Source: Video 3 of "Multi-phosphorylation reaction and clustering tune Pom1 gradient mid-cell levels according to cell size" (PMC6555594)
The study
Schizosaccharomyces pombe cells are rod-shaped, and the kinase Pom1 forms a concentration gradient on the plasma membrane with its maxima at the cell poles. The authors combine phosphorylation-site mutants with single-molecule, confocal and TIRF imaging to study how the gradient is formed and how Pom1 acts on its substrate Cdr2.

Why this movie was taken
It is one of four example movies of Pom1 clusters, here in the Pom1-3A mutant, in which three autophosphorylation sites are replaced by alanine; other movies show wild-type Pom1 and Pom1-5A. Single panel, live cell, TIRF, so only signal near the cortex is detected. Greyscale is Pom1-3A-GFP; brighter means more signal. Small orange targets mark clusters the authors chose to follow. The thin cyan line is not explained but is probably the cell outline. Imaged every 100 ms over 8 s, with a printed clock in seconds; file frames repeat time points. No scale bar.

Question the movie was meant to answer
How do individual cortical Pom1-3A clusters behave over seconds, in position, brightness and persistence?

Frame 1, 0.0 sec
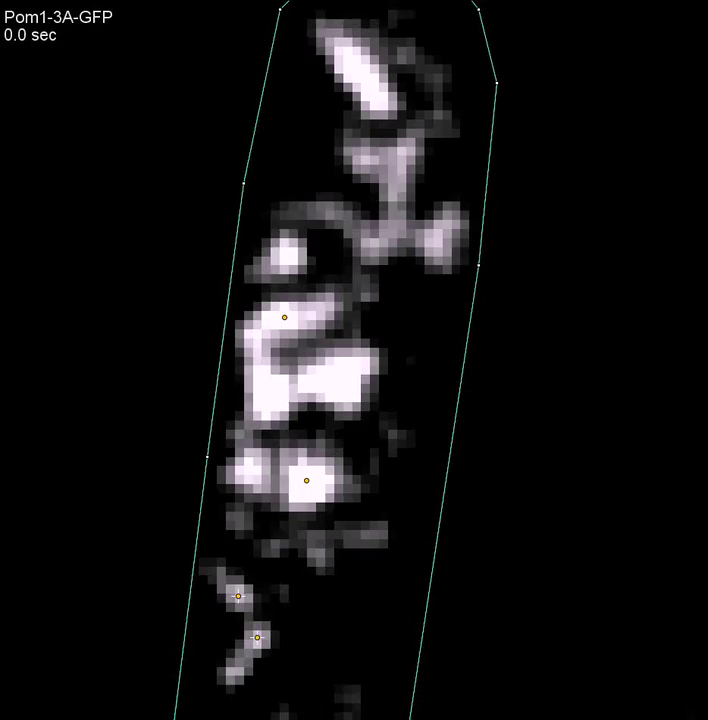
Pom1 is a DYRK-family kinase that binds the inner face of the plasma membrane and forms the polar gradient in these rod-shaped cells. From other work, a Tea4-phosphatase complex dephosphorylates Pom1 at the cell poles so that it binds the membrane, diffuses and detaches again as molecules autophosphorylate one another (PMC4547846). Whether clusters assemble on the membrane from single molecules is disputed: wild-type clusters have also been seen to bind and release as preformed units, staying under 2 s on average and wandering only within submicron patches (PMC6524964). Fewer Pom1 molecules reach mid-cell, where the substrate Cdr2 forms nodes that promote mitotic entry. In Pom1-3A, three autophosphorylation sites cannot be phosphorylated, so clusters might be expected to stay longer and travel further; kinase-dead clusters do dwell longer on synthetic bilayers (PMC6524964).

At the start, the cortical Pom1-3A is already strongly uneven. One tapered cell end, probably a pole, is in view, and intense clusters extend well back from it along the flank, several touching in a branched patch, with fainter ones further away. The brightest patches are not at the very tip, so a single instant does not give a smooth gradient, though TIRF may miss membrane curving away from the coverslip. The large patches probably hold many molecules or several unresolved clusters, and display saturation hides their relative content. The followed set includes both bright and dim clusters; their mobility and lifetime cannot yet be judged.

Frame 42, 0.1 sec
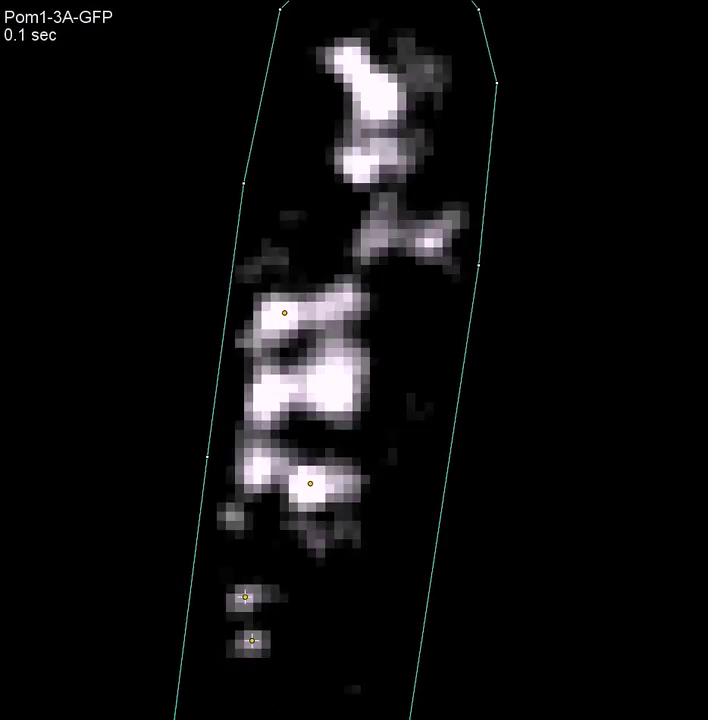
Over a single 100 ms step, the larger Pom1-3A clusters hold their places on the membrane while the weaker signal around them reshuffles. All four followed clusters persist, each moving less than one camera pixel, too little to separate slow diffusion from localisation error. The big flank patches also stay put, as expected if many Pom1 molecules in one assembly diffuse slowly together.

Smaller pools look less stable. A compact bright spot just poleward of the uppermost followed cluster almost disappears, while a patch behind the polar cluster brightens. The lost spot may have left the membrane, dispersed or joined its neighbour; one step cannot tell, and photon noise, exaggerated by the hard display contrast, could contribute. If it detached, blocking three autophosphorylation sites does not abolish release. The faint bridges between clusters also change, so the branched patch noted earlier was probably separate clusters blurred together, at least in part, rather than one fixed structure.

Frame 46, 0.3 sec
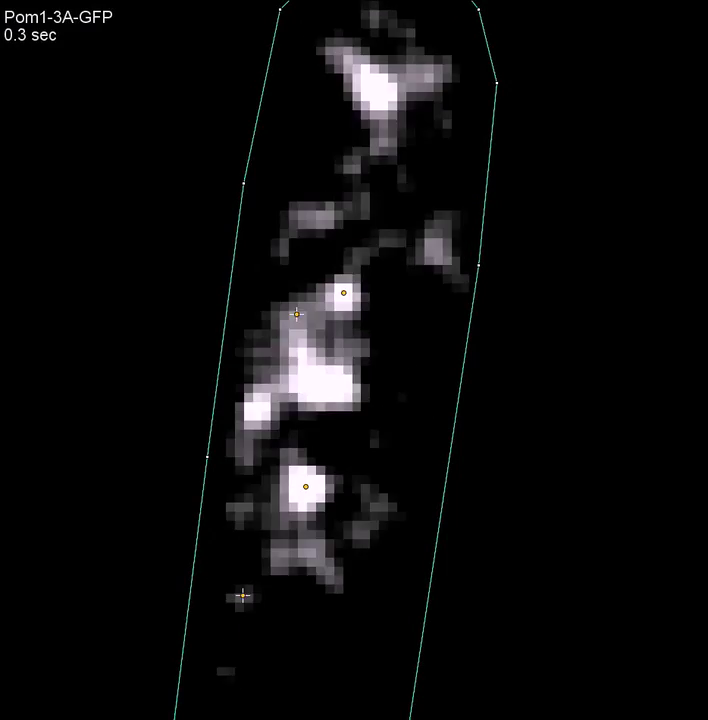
Pom1-3A clusters now part ways: some persist while others lose most of their signal within 200 ms, so the stability in the last note does not extend to every bright cluster. The uppermost followed cluster dims in steps to a diffuse smear as its neighbour along the same bar sharpens and becomes a followed cluster itself. Molecules may have passed between them, but independent loss and gain, or motion within an unresolved bar, would look the same.

The patch behind the polar cluster brightened only briefly and has nearly gone, as has the bright spot beside the lower intense followed cluster, which itself stays bright and almost still. Of the two faint clusters farthest from the pole, one is no longer detected and the other is weaker.

Nearly every part of the membrane dims together at 0.3 s, by about a quarter in total, so a brief change in illumination or focus probably contributes and, with faint signal clipped to black, would erase dim clusters while sparing saturated ones. The patch behind the pole and the spot beside the lower cluster lose more than that, so some molecules may have dispersed or unbound there, through remaining autophosphorylation sites or by simply leaving lipid, but the movie does not separate these.

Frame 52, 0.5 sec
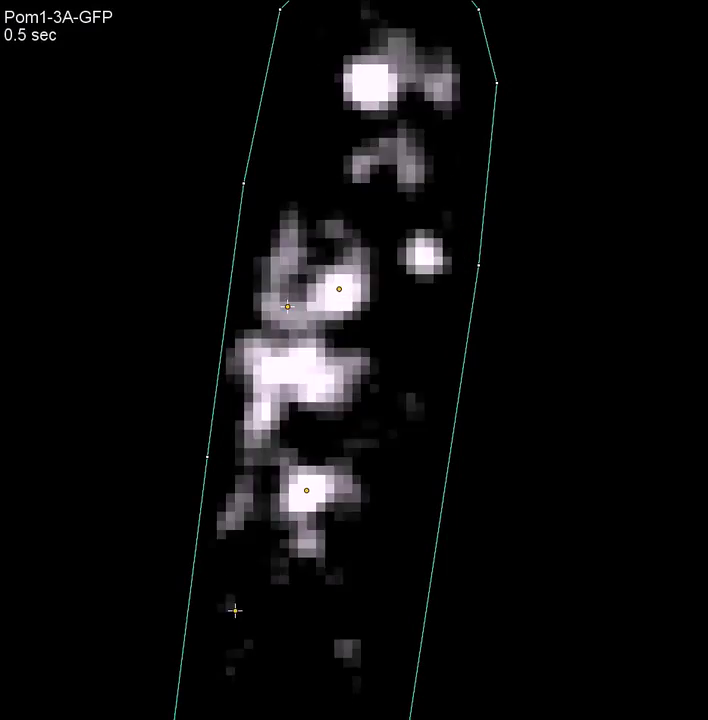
The Pom1-3A clusters mostly keep their places while their signal fluctuates, so a dim moment does not mean that a cluster has left the membrane. The newer of the two adjacent followed clusters fades at 0.4 s and is bright and broader again by 0.5 s, within about a camera pixel of where it was. The large flank patch also weakens and recovers. Distant regions gain signal together at 0.5 s, by about a third overall, so part of this dip and recovery is probably a shared change in illumination or focus; local exchange, GFP blinking and photon noise may add to it.

One change runs against the shared dip: at 0.4 s a compact bright cluster returns poleward of the followed pair, where one was lost at 0.1 s, then spreads at 0.5 s. New binding or local gathering at a previously used site is plausible.

The lower intense cluster stays bright and almost still throughout, consistent with a larger, slowly diffusing assembly. On the opposite flank, diffuse Pom1-3A sharpens into a compact spot, which could be clustering or new binding, but only one frame supports it. The faint followed cluster nearest mid-cell is barely detectable, so its apparent two-pixel shift away from the pole is not reliable evidence of diffusion.

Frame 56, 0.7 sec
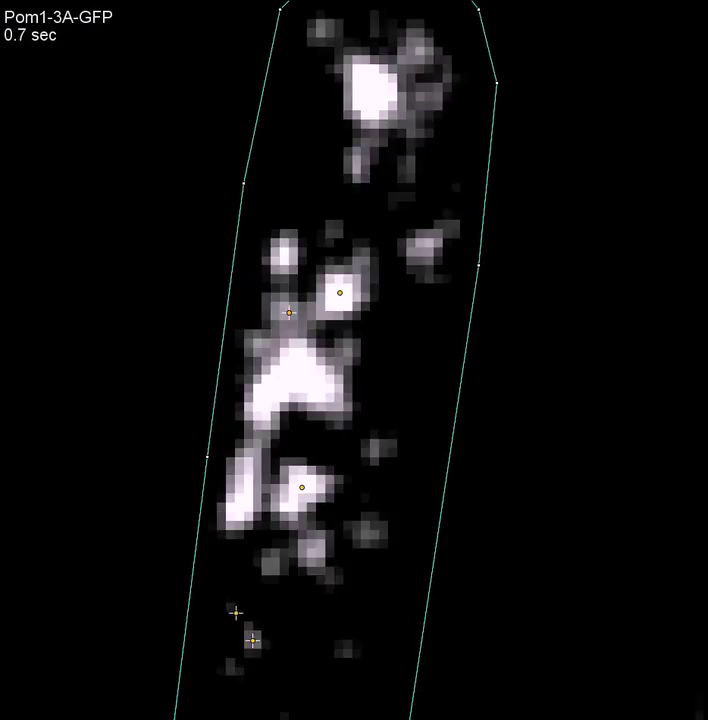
Pom1-3A now gathers at a flank site beside the lower intense followed cluster: faint signal becomes a bright, elongated patch by 0.6 s and is still bright at 0.7 s. Holding for two frames, this gain is less likely to be photon noise and probably reflects new binding or local convergence of molecules. The neighbouring followed cluster keeps its signal and only jitters by up to about a pixel, so it is not an obvious donor.

Elsewhere gains are short-lived. The uppermost followed cluster flares at 0.6 s and is dim again at 0.7 s, and the compact spot on the opposite flank weakens within 100 ms, so it was not the start of a lasting cluster. A spot poleward of the uppermost cluster brightens, then shrinks, near where one was lost earlier.

Toward mid-cell, both faint clusters are followed again; the one counted as missing may therefore have dropped below detection rather than detached, though a fresh arrival would look the same.

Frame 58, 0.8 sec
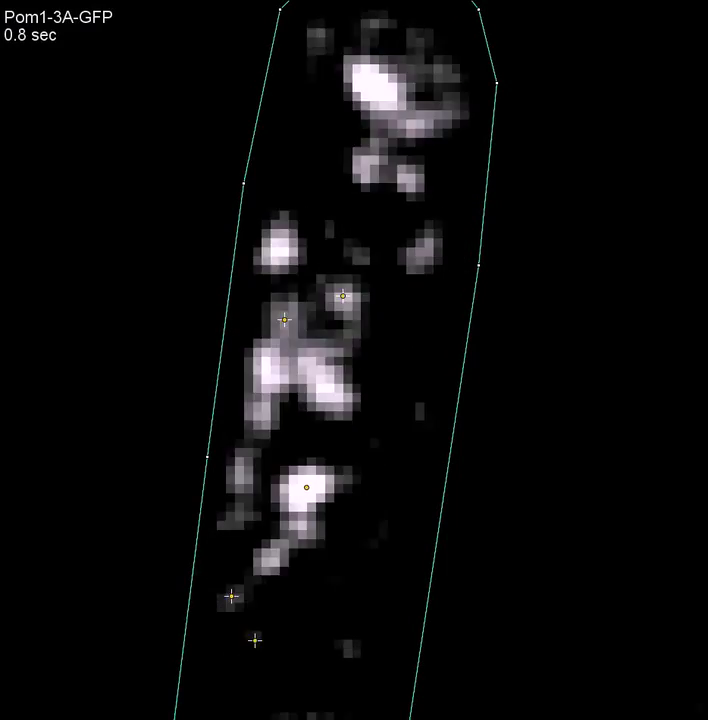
Most of the Pom1-3A that gathered beside the lower intense followed cluster is gone after about 200 ms, its elongated patch now weak and broken into two faint remnants. The binding or convergence I thought probable in the last note therefore built no lasting cluster; rapid unbinding, dispersal along the membrane or GFP blinking would all fit. The neighbouring intense cluster stays in place with much the same signal, though saturation prevents testing whether it took up those molecules and would also hide a modest dimming. Total cortical signal falls by about a quarter in this step, so shared illumination or focus may contribute, but the elongated patch loses nearly three quarters and signal behind the polar cluster rises, so local loss is needed too.

The large flank patch resolves into two lobes, supporting separate clusters blurred together. They may have moved apart, but loss of signal between them could simply reveal peaks hidden by saturation. The newer of the two adjacent followed clusters also dims sharply, shifting less than a pixel, while the spot poleward of the pair persists and broadens. Toward mid-cell, one very faint cluster appears about two pixels nearer the pole, too weak to establish movement.

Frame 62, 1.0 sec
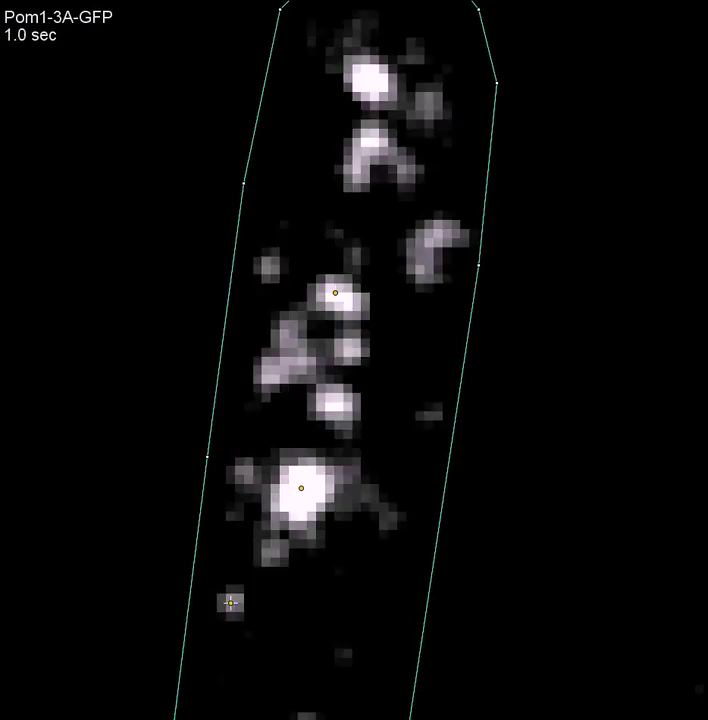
The Pom1-3A assemblies on the flank keep rearranging, while the lower intense followed cluster remains bound in place. That cluster stays within a pixel and looks broader by 1.0 s as the tail beside it shrinks. It may have gained molecules, but overlap or saturation could explain the wider footprint.

The two-lobed patch develops a peak in its former gap at 0.9 s, then separates into a dim patch and compact spots. This weakens the idea that two clusters simply moved apart, and fits changing overlap, exchange or motion among small assemblies. Of the adjacent followed pair, the one nearer the flank loses its marker in this merged signal, so its disappearance is not evidence of detachment. The other dims and brightens again almost in place.

Poleward, a bright flank cluster stretches toward mid-cell at 0.9 s with little loss of signal, then mostly fades at 1.0 s, so molecules probably spread along the membrane before dispersing or unbinding. Signal on the opposite flank grows. Of the faint mid-cell pair, one persists and the other stays undetected.

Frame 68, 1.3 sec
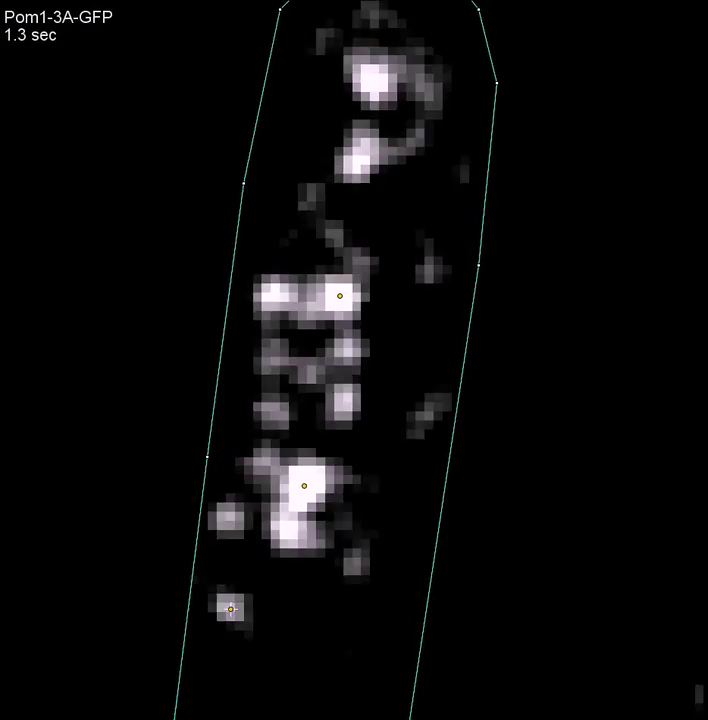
Pom1-3A gains and loses signal at several cortical sites within 100-200 ms, while a few assemblies outlast these changes. The followed cluster nearest mid-cell is most informative, because it has no close neighbour to blur into it. It brightens sharply at 1.1 s, stays bright at 1.2 s and dims by 1.3 s, within about a pixel of its place. Brief binding and unbinding, GFP blinking or small depth changes in the TIRF field would fit; overlap would not.

The lower intense cluster hardly moves, but its bright core narrows as the signal on its mid-cell side builds into a second lobe by 1.3 s. The cluster may be splitting or passing molecules on, or a separate cluster may be strengthening beside it.

Beside the uppermost followed cluster, Pom1-3A concentrates briefly at 1.1 s and disperses as another cluster strengthens poleward of it. This gap is too wide to assume transfer. The opposite-flank signal largely disappears only by 1.3 s.

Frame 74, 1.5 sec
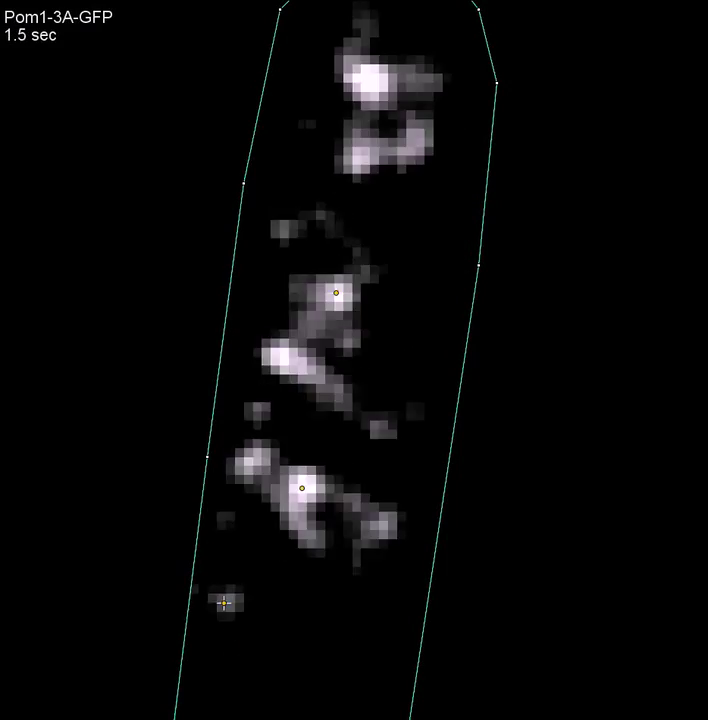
Pom1-3A's second lobe beside the lower intense followed cluster largely disappears within 100 ms, so the possible split raised in the last note did not produce a lasting daughter cluster. All regions dim together at 1.4 s, by about a third in total, which points to a shared change in illumination or focus, but the lobe loses about two thirds, so dispersal or unbinding probably adds to it. The followed core stays within about a pixel, but its bright area shrinks by 1.5 s as a weaker, separate spot appears toward the opposite flank. Molecules may be passing to that spot; saturation and new binding prevent a choice.

Between the two intense followed clusters, faint signal gives way to a compact bright patch at 1.4 s, against the shared dip, and it persists with a weaker oblique tail at 1.5 s. It lies close to where Pom1-3A concentrated briefly at 1.1 s, so local convergence or new binding at a reused site is probable, though the tail could be several unresolved spots. Meanwhile the uppermost followed cluster loses its flank-side neighbour and then dims in place.

The brightest cluster near the pole persists. The followed cluster nearest mid-cell stays weak, and its roughly one-pixel poleward shift is too small to establish movement.

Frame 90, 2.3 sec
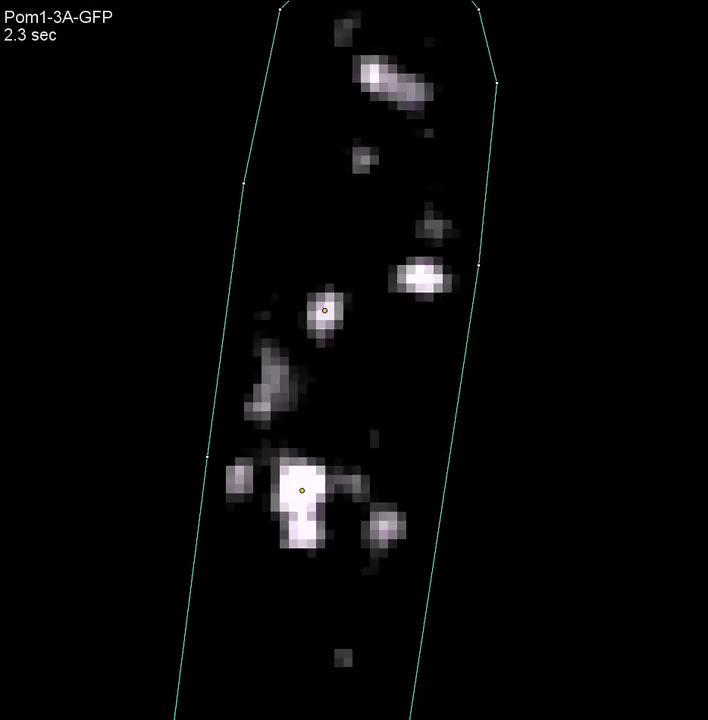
Pom1-3A now builds a cluster that holds its place for about 0.7 s. On the opposite flank, level with the uppermost followed cluster, faint signal at 1.6 s strengthens by 1.9 s and remains bright from 2.0 to 2.3 s, within about a pixel of one place. It stands apart from other bright clusters, so overlap is unlikely. Much of the membrane brightens at 1.9 s, so part of that step is probably shared, but growth sustained over several frames fits continued binding or capture of diffusing molecules better than blinking.

The lower intense cluster sinks into a dim bar at 1.6-1.7 s, then recovers and grows; by 2.3 s its connected flank arm has shrunk to a separate spot. It may have absorbed that arm, but direct binding would look similar.

Behind the polar cluster, another assembly brightens at 1.6 s, holds its place until about 2.0 s and is nearly gone by 2.3 s. The followed cluster nearest mid-cell is undetected at 1.7 s, with only a faint trace at 2.0 s, so it probably dispersed or unbound. The uppermost one ends about two pixels from its 1.5 s position, but wavers along the way, so directed movement is not shown.

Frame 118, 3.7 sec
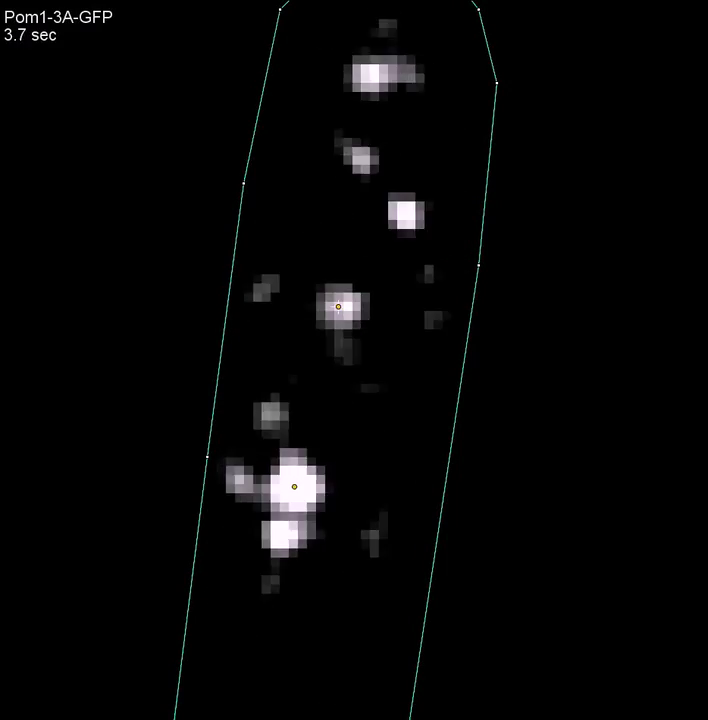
Pom1-3A now loses the opposite-flank cluster that formed at 1.6 s: it dims at 2.8 and 3.0 s, is bright again at 3.2-3.4 s and leaves only traces by 3.6 s. It was detectable for about 2 s, near the average of just under 2 s reported for wild-type clusters (PMC6524964). Just poleward, a second cluster becomes distinct at 3.3 s and is compact and bright by 3.5-3.7 s. Because both were present at 3.3-3.5 s, the old cluster did not simply move there. Molecules may have diffused across, but separate unbinding and new binding would look the same.

The polar cluster nearly empties at 2.5-2.6 s and is bright again at 2.7 s. At 2.5 s the whole membrane loses about half its signal, so illumination or focus is probably involved, but at 2.6 s the pole dims further while the lower followed cluster brightens, so local loss or blinking is needed too.

The lower cluster keeps its core within about a pixel. Its mid-cell lobe separates as a dim spot at 3.2 s, overlaps the core again, then shows as a bright peak by 3.7 s, so it is probably a neighbouring assembly. The uppermost followed cluster persists through brief dips at 2.9 and 3.3 s, wandering with a net shift of one to two pixels, consistent with slow or confined diffusion. The followed cluster nearest mid-cell does not convincingly return.

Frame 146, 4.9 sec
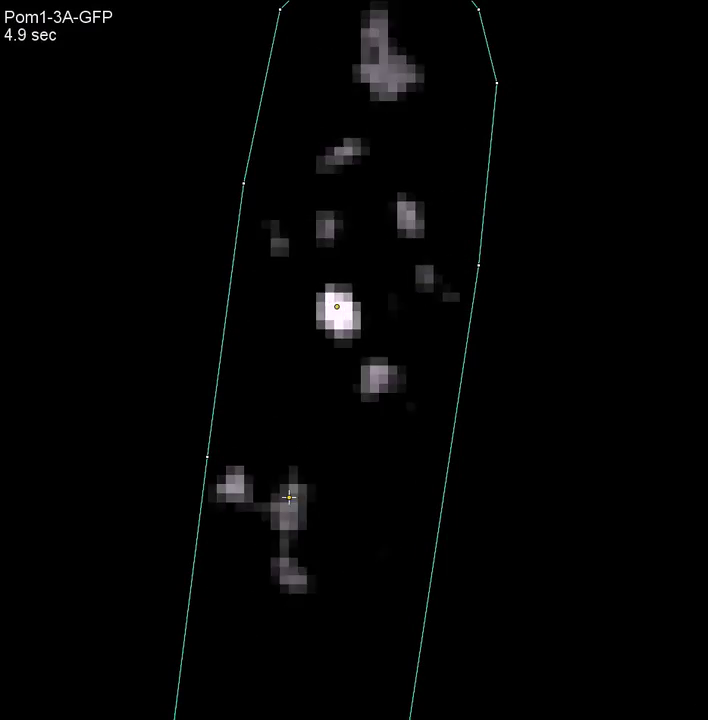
The longest-lived followed Pom1-3A assembly, on the flank toward mid-cell, now loses much of its cortical signal. Its compact core weakens from 4.0 s to a low at 4.1-4.2 s, brightens with flank and mid-cell arms at 4.5-4.6 s, then leaves a dim, broken remnant by 4.9 s. Molecules may have spread along the membrane or unbound, but this site recovered from similar dips near 1.7 and 4.2 s, so the loss may not be final. The roughly two- to three-pixel marker shift toward the flank at 4.6 s probably reflects merging with the arm rather than travel.

The uppermost followed cluster nearly fades at 4.2 s, strays up to two pixels and returns nearly to its start, ending slightly brighter, which fits confined motion or replacement in place. Mid-cell of it, another cluster strengthens by 4.5 s; by 4.9 s signal lies about three pixels further inward, through diffusion or replacement.

The opposite-flank cluster that became distinct at 3.3 s stays within about a pixel and, despite a deep dip at 4.0 s, is still present at 4.9 s, so some unfollowed assemblies or their sites persist for well over a second. The polar cluster nearly disappears at 4.0-4.2 s, recovers by 4.4 s and spreads into a weak, tipward-extending patch.

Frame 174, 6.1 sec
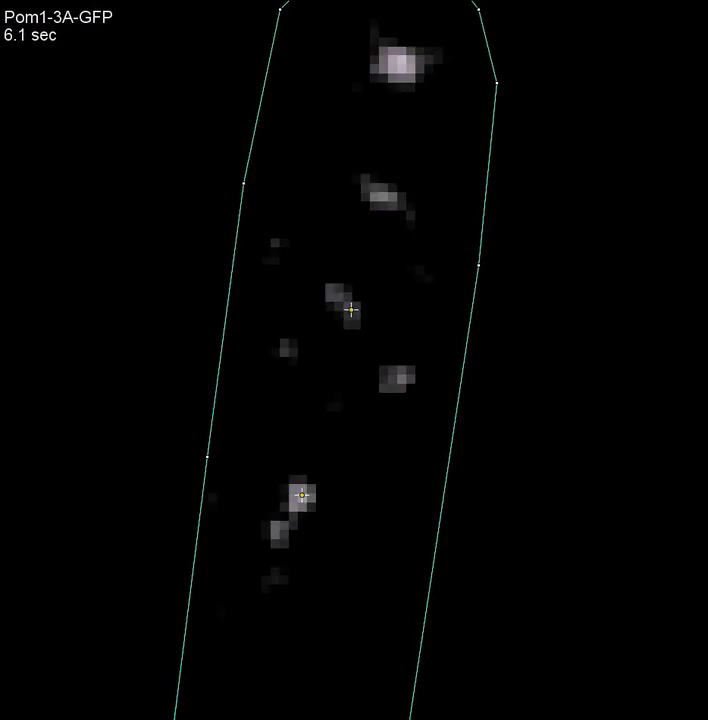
Pom1-3A is probably leaving its brightest remaining assembly through dispersal or unbinding. The uppermost followed cluster is strong until 5.1 s, partly recovers at 5.5 s after a dip, then nearly vanishes at 5.6 s as a compact patch appears about seven pixels toward mid-cell and the flank. It flickers back at 5.7 s and, with long arms, at 5.9 s, and leaves a weak, two-part remnant at 6.1 s. The polar cluster brightens strongly at 5.8-5.9 s, so uniform bleaching or defocus cannot explain the loss, although bleaching may contribute.

The lower followed cluster bears out the earlier caution that its loss might not be final: it refills by 5.2-5.6 s, falls to a trace at 5.7 s, shows only fragments at 5.9 s and is compact again by 6.1 s, within two pixels of its 4.9 s position. Rebinding, local capture or a replacement cluster would all fit.

On the opposite flank, the cluster present since 3.3 s brightens at 5.2 s and is gone by 5.5 s, about 2 s after it became distinct. A new one begins behind the pole, about six pixels away; a strand links the two sites at 5.6 s, so transfer is possible but not shown. Mid-cell of these, another opposite-flank assembly becomes the brightest on the membrane at 5.2 s and keeps its site through 6.1 s while weakening.

